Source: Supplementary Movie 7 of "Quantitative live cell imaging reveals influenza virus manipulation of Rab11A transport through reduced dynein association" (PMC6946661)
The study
The authors use dual-view light-sheet microscopy (diSPIM) to film and track fluorescent puncta in 3D in live human A549 lung epithelial cells, and test how cytoskeletal drugs and virus infection affect their motion.

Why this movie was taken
It is the nocodazole (microtubule-depolymerizing drug) sample in a set with vehicle (DMSO) and latrunculin A (actin-depolymerizing drug). An A549 cell was infected with H1N1pdm PA::GFP virus (MOI 1), given nocodazole at 4 h post infection and imaged at 16 h. White/grey is GFP-tagged PA, a viral polymerase subunit used as a surrogate for viral ribonucleoprotein. In frames with overlays, blue is the labelled nucleus, whose signal is excluded from tracking; red spheres are probably detected spots, and coloured lines are tracks over 2 µm (by displacement), probably coloured by time (blue early, red late, as in Movie 1). Single-colour volumes are about 0.7 s apart; the printed clock reads 0 s in the first frame and 418.325 s in the last. Scale bar 5 µm.

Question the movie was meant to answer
How, and where in the cell, do PA::GFP puncta move after nocodazole treatment?

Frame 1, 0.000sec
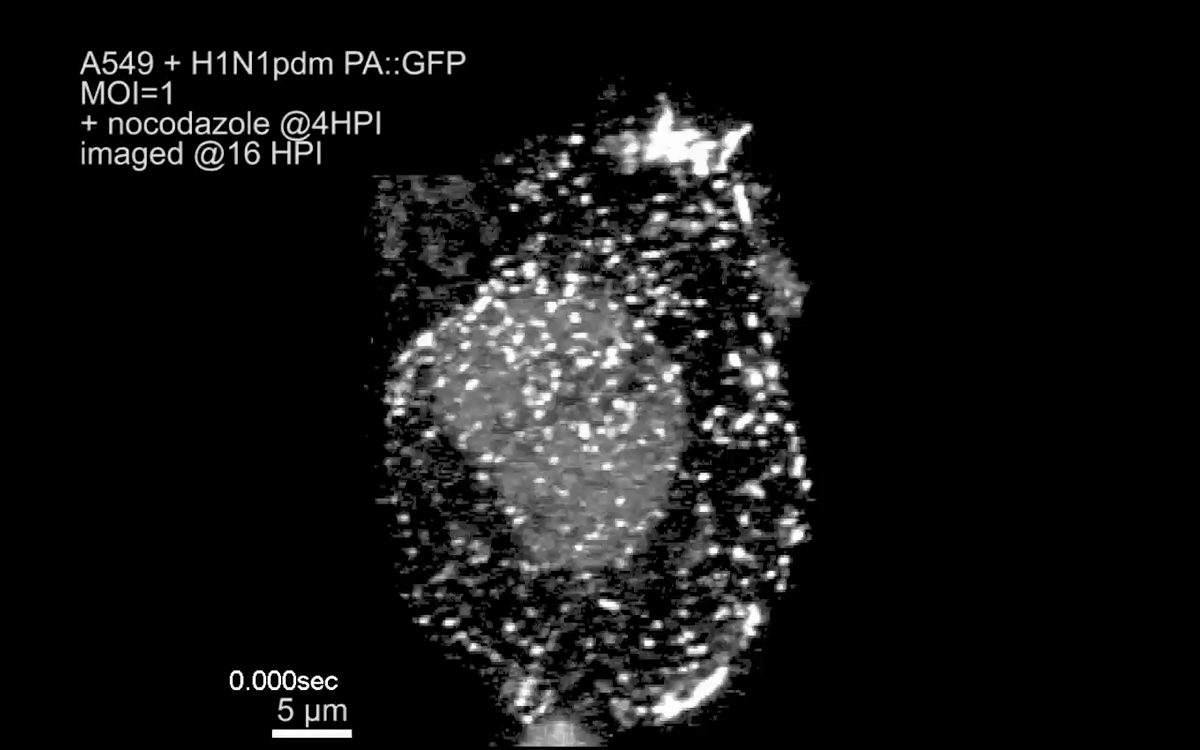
This A549 lung epithelial cell has been turned into a site of influenza genome assembly. PA, with PB1 and PB2, forms the polymerase that copies the viral RNA segments in the nucleus. From other work, the eight segments leave as ribonucleoproteins (vRNPs), collect on Rab11A-positive membranes and travel to the plasma membrane, where a full set is packaged into budding virions. Microtubule motors normally carry much of the fast, long-range part of that trip, while actin and myosin V can serve Rab11A near the cortex. Nocodazole, present for about 12 h, should have removed most microtubules, so the movie asks what movement is left and where.

At 16 h post infection the cell is well into export: PA::GFP fills the nucleus as a diffuse pool, and hundreds of separate puncta, presumably vRNP clusters on Rab11A membranes, are scattered through the cytoplasm out to the periphery. Those over the nucleus may lie above or below it in this projected volume. PA is also concentrated in patches and short rods at the cell margin, perhaps vRNPs gathered at the cortex or in protrusions. So viral cargo has reached the edge, but some may have arrived before the drug acted, and a single frame cannot show how it moves.

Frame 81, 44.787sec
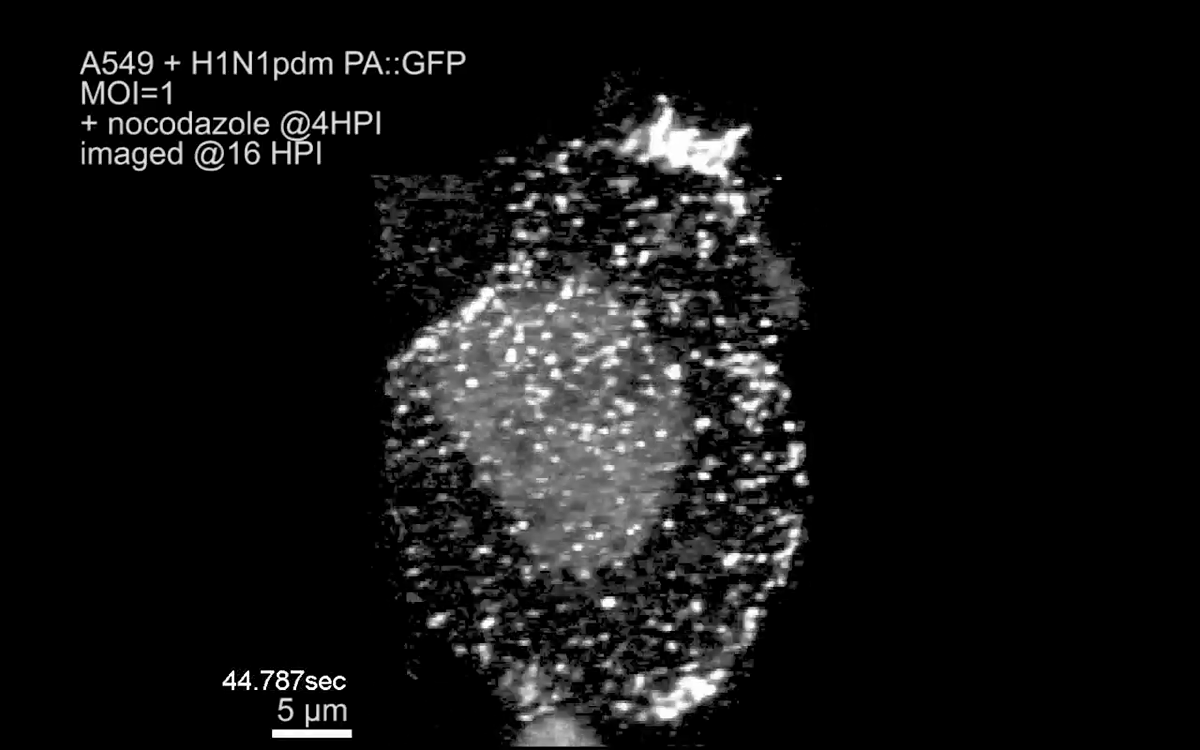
The puncta are still moving without an intact microtubule network, but how much depends on where they sit. Over the nucleus most hold their places: about 80% of puncta have one at the same spot (within 0.25 µm) 10 s later and about 65% after 45 s. In the cytoplasm between nucleus and margin only about a quarter do after 10 s, and after 45 s hardly more than the 8% or so expected by chance. The still ones could be tethered in thin cytoplasm above or below the nucleus, or be PA foci inside it. In the mobile zone a cluster gathers into an elongated group by about 15 s and loosens again, as if vRNP-bearing membranes diffuse or are pushed locally. Even there, a bright punctum at the nuclear edge and another just beyond it hardly shift.

At the cortex, the large PA-rich patches persist, so they are probably anchored accumulations rather than cargo passing through. They are not rigid: the short rod beside the largest patch shortens to a compact spot, either by remodelling or by tilting in the projection. Along the opposite side of the nucleus, a row of puncta tightens into bright streaks that are still there at the end, so this is more than a passing alignment. The nuclear PA pool shows no clear change.

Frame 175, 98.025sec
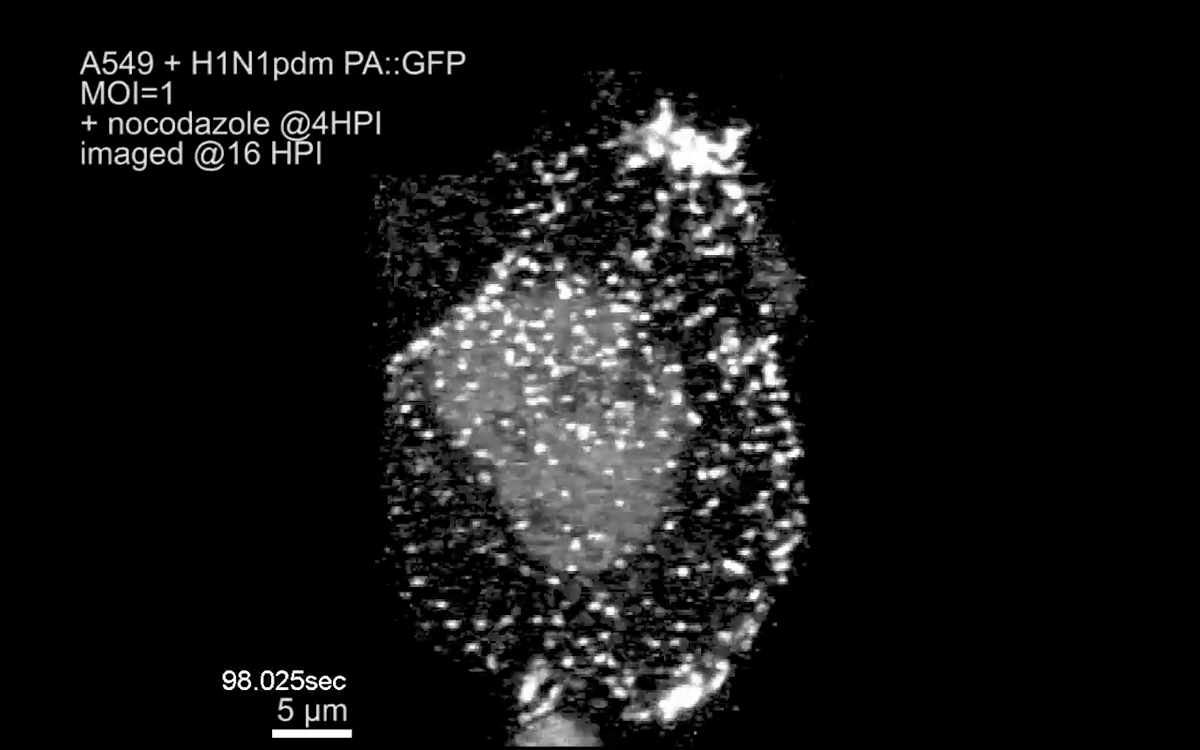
Without microtubules, the cell keeps its cargo in the same neighbourhoods while constantly reshuffling it within them. The group of puncta between the nucleus and the nearby margin stays there throughout, but its members draw into a hooked chain by about 62 s and are again a looser, branching cluster at 98 s. A shared membrane or actin scaffold might confine them. Vesicles that merely touch and separate, or the liquid-like vRNP-Rab11A condensates described in other work, could look similar; PA alone cannot tell these apart.

The cortical accumulations also persist while their edges remodel. The largest patch loses some of its compact outline by 98 s, with more strings of puncta lying just inside it, though whether cargo is arriving or leaving is unclear. The nearly continuous marginal band toward the opposite pole breaks into separate spots and short segments.

The punctum at the nuclear edge and its neighbour just beyond the nucleus have not left: both stay within about 0.3 µm of one site for all 98 s. That is too long for free diffusion of a small carrier, so something probably tethers or cages them, although a projected view hides movement in depth. Nuclear PA remains steady, with no visible net depletion on this timescale.

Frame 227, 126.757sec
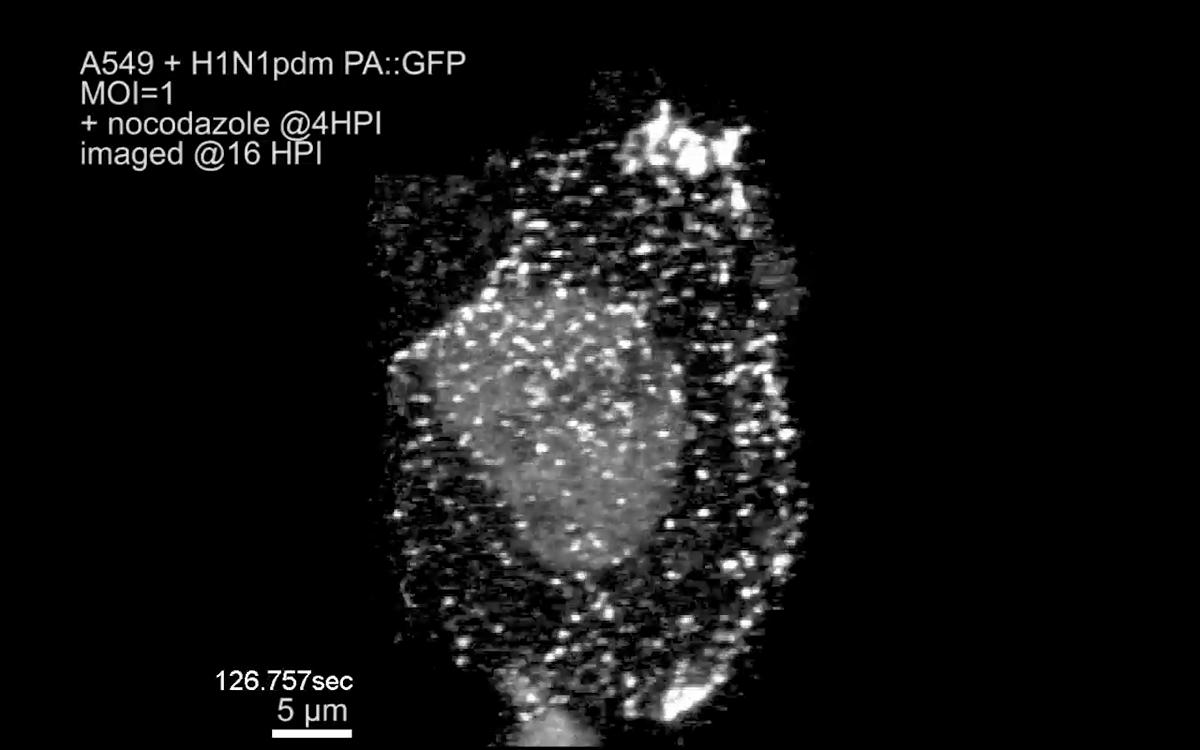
Without microtubules, the cell still concentrates viral cargo locally at its cortex. Just inside the largest marginal patch, the strings of puncta seen at 98 s thin out, and beside it a loose marginal chain condenses by about 112 s into a bright short rod that remains to the end. Puncta coalescing on a cortical actin or membrane scaffold would explain this, though a chain tilting or shifting in depth could look similar. The patch itself stays in place while its outline opens into loops and closes again, so its contents are probably anchored but still rearranging.

Deeper in, the cluster between nucleus and margin spreads into separate puncta by about 112 s and partly regroups near the margin by 127 s, which favours transient contacts over a stable shared carrier. By contrast, puncta overlying the nucleus mostly hold position: nearly 60% still have one at the same spot after the full 29 s, against under 20% in the neighbouring cytoplasm. About 35 sites over the nucleus have stayed occupied since near the start, so confinement there is the rule rather than the exception. No long directed run can be followed with confidence.

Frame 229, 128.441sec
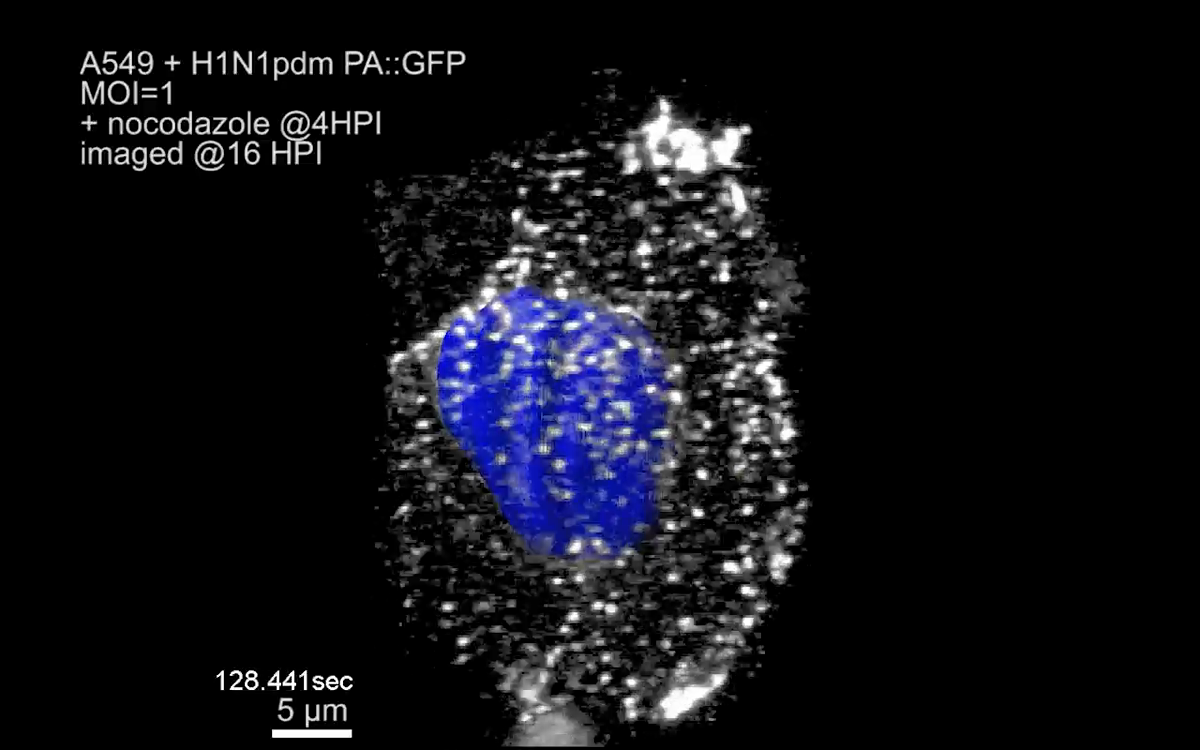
The cell itself hardly changes in these 1.7 s. The outlined nucleus is an analysis overlay that now covers the diffuse PA, not a sudden change in nuclear PA. It does clarify where the cargo sits: the outline matches most of the diffuse pool, supporting a large nuclear store of PA, while the puncta-rich corner beside the nucleus and the bright puncta along the opposite nuclear edge fall outside it. Those are probably vRNP-bearing membranes in the perinuclear cytoplasm. Many puncta still show over the outlined nucleus, and some may lie in thin cytoplasm above it, but this view cannot settle their depth. A crease down the nuclear surface could be a shallow fold or a product of the segmentation.

Several bright puncta beside the nucleus barely move, and the cortical patch and its neighbouring rod stay in place, as expected for locally confined cargo. Two seconds is too short to exclude slower transport; tracking cytoplasmic puncta over longer times is needed.

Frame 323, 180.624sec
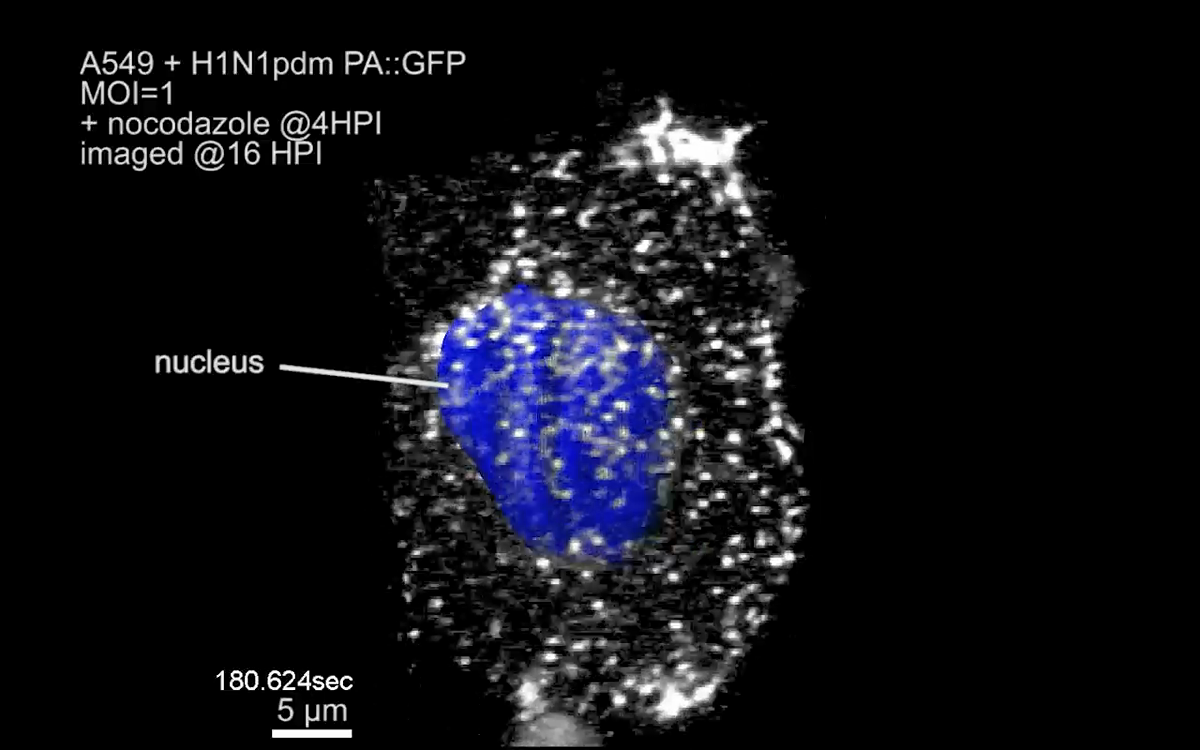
The cell keeps viral cargo at its cortex but keeps remodelling each store, and two accumulations change in opposite ways. The largest PA-rich patch goes from separate lobes to a flatter, more continuous mass with pointed corners, mostly by about 155 s, while the dense bar at the opposite pole breaks into a granular cluster by about 164 s and is only starting to regather at 181 s. Because they diverge, drift or focus shift of the whole cell is unlikely to explain both; local actin or membrane remodelling is a plausible cause. The rod beside the largest patch opens into a beaded marginal chain, so it was a temporary assembly.

Along the margin flanking the nucleus, a broad crowd of puncta narrows towards a thin line at the edge. Nearer the opposite pole, cargo briefly fuses into a smooth marginal streak about 4 µm long at 155 s, which separates into puncta again by about 174 s, so continuous cortical lines form and dissolve within tens of seconds. Depth changes could contribute. A perinuclear string of puncta disperses by 181 s, whereas a pair at the nucleus's narrow end stays nearly fixed for all 52 s. The same is true of most puncta over the nucleus, about 60% of which have one at the same spot after 52 s. No long-range run can be followed between these regions.

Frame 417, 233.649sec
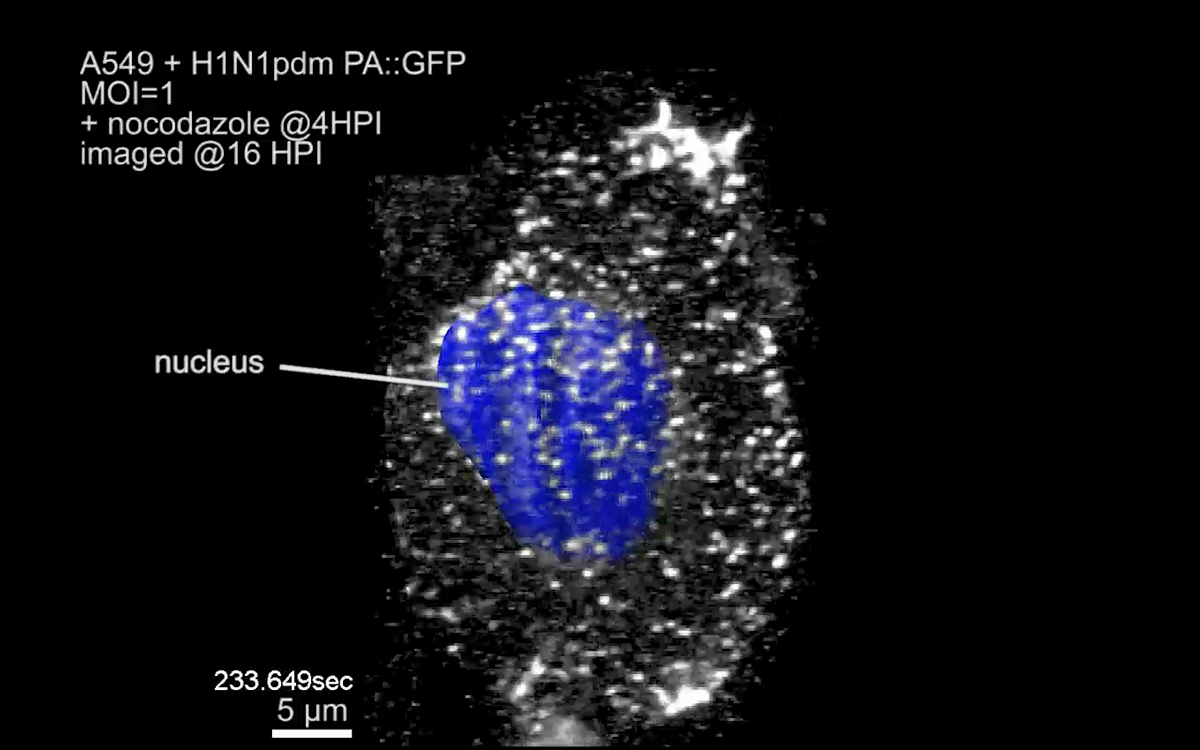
The cell's cortical cargo stores prove reversible as well as long-lived. The dense bar at the opposite pole, which had loosened earlier, draws back into a compact wedge by about 190 to 198 s and stays so through 229 s, so PA-rich material can disperse and regather at one site within about half a minute. The largest patch goes the other way: its inner side breaks into separate puncta between about 207 and 224 s, and by 234 s it is a more branched mass. Its brightest area stays near 12 µm² all the while, so this looks like rearrangement rather than release of cargo. Cargo held on a changing actin-rich cortex or membrane protrusion would fit, but PA shows neither, and tilting could alter the outline.

Along the margin flanking the nucleus, the thin line fragments into spots and short chains, weakening my suggestion that cargo was settling there. The pair at the nucleus's narrow end is still in place. One of its members, and the punctum at the nuclear edge, have stayed within about 0.3 µm since the first frame, so their confinement has now lasted 234 s. The punctum just beyond the nucleus, fixed until about 180 s, fades or moves off its site, so even long-held cargo can be released or leave the imaged depth. I can follow no long run between regions.

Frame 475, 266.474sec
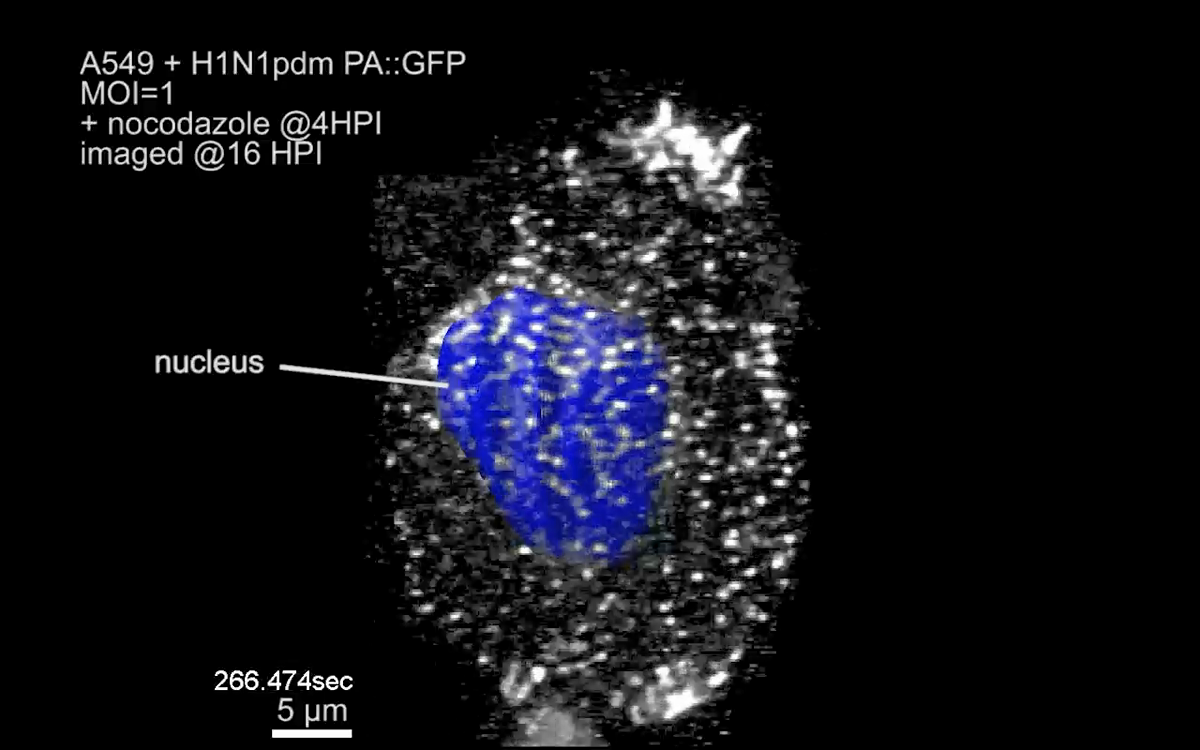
The cell keeps rebuilding short-range assemblies of viral cargo without sending them elsewhere. At the perinuclear corner facing the largest cortical patch, scattered puncta draw into a nearly straight chain by about 245 s, pointing away from the nucleus. It breaks into separate puncta within about 5 s, yet a looser row occupies the same place to the end. An actin or membrane strand might guide such alignment, but no punctum can be seen travelling along it, so this is not evidence of directed transport.

A short curved chain on the margin flanking the nucleus lasts longer, holding its site while its members shift, probably through cortical confinement. The largest patch keeps its pointed corners but ends broader and more finely stranded, and the wedge at the opposite pole opens into a granular, partly looped cluster, so its compact state was temporary.

The pair at the nucleus's narrow end becomes indistinct by about 261 s; departure, dispersal or a depth change could explain that, so its confinement cannot be extended to the end.

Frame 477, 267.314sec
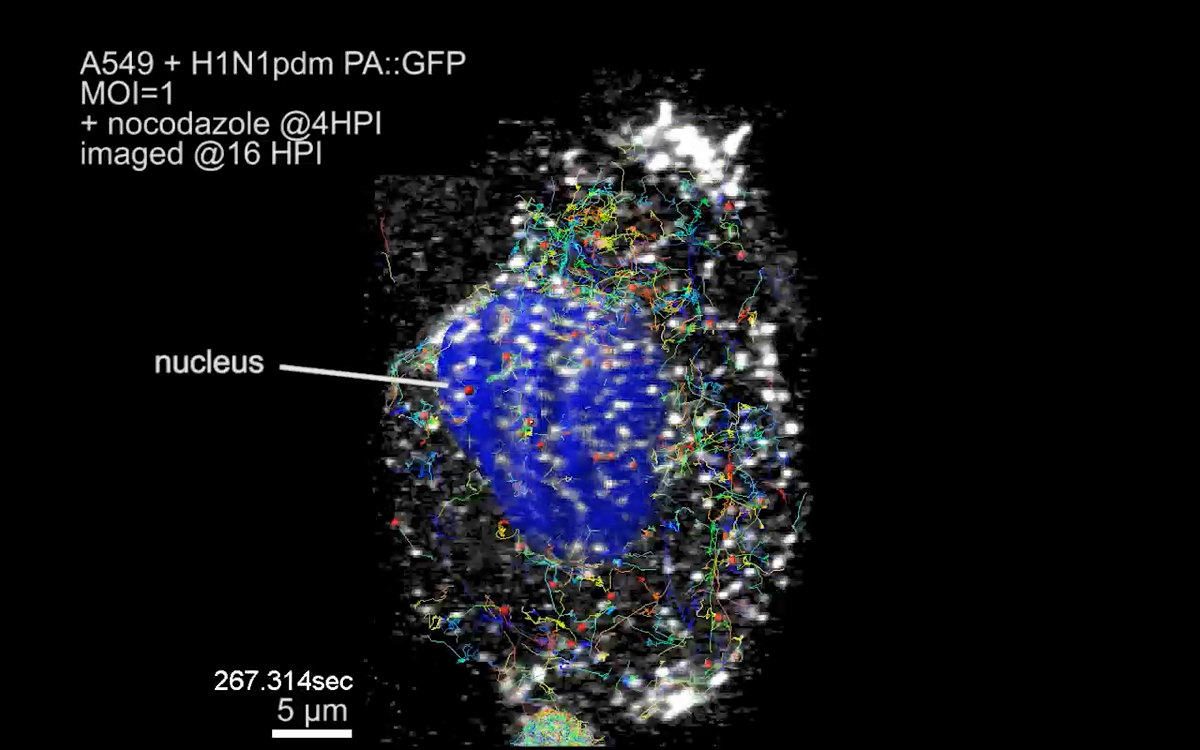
Without microtubules, the cell still moves some viral cargo over several micrometres, mostly by wandering within a neighbourhood. The cell hardly changes in under a second; what is new is the overlay of tracks, which already carries late-time coding and so appears to include movements still to come. They tangle most densely between the nucleus and the largest cortical patch and along the flank between nucleus and margin, the two zones where puncta turned over fastest in the raw frames. Many are kinked and double back, as expected for confined diffusion or pushing by actin and myosin. A few are straighter, including one running several micrometres parallel to the flanking margin, so my earlier failure to follow long runs reflected the difficulty of matching puncta by eye. Actin-based transport or surviving microtubules could explain these.

Almost no tracks enter the largest cortical patch and only a few run along the store at the opposite pole, consistent with anchored cargo, though crowding may defeat tracking and displacements under 2 µm are hidden. That cutoff also favours mobile puncta: only about 30 of several hundred puncta carry a detection mark. The dense tangle over a diffuse body at the cell's lower end, perhaps a neighbour's unmasked nucleus, may be tracking noise. Two short tracks lie in dim background outside the cell, so some tracks certainly are noise.

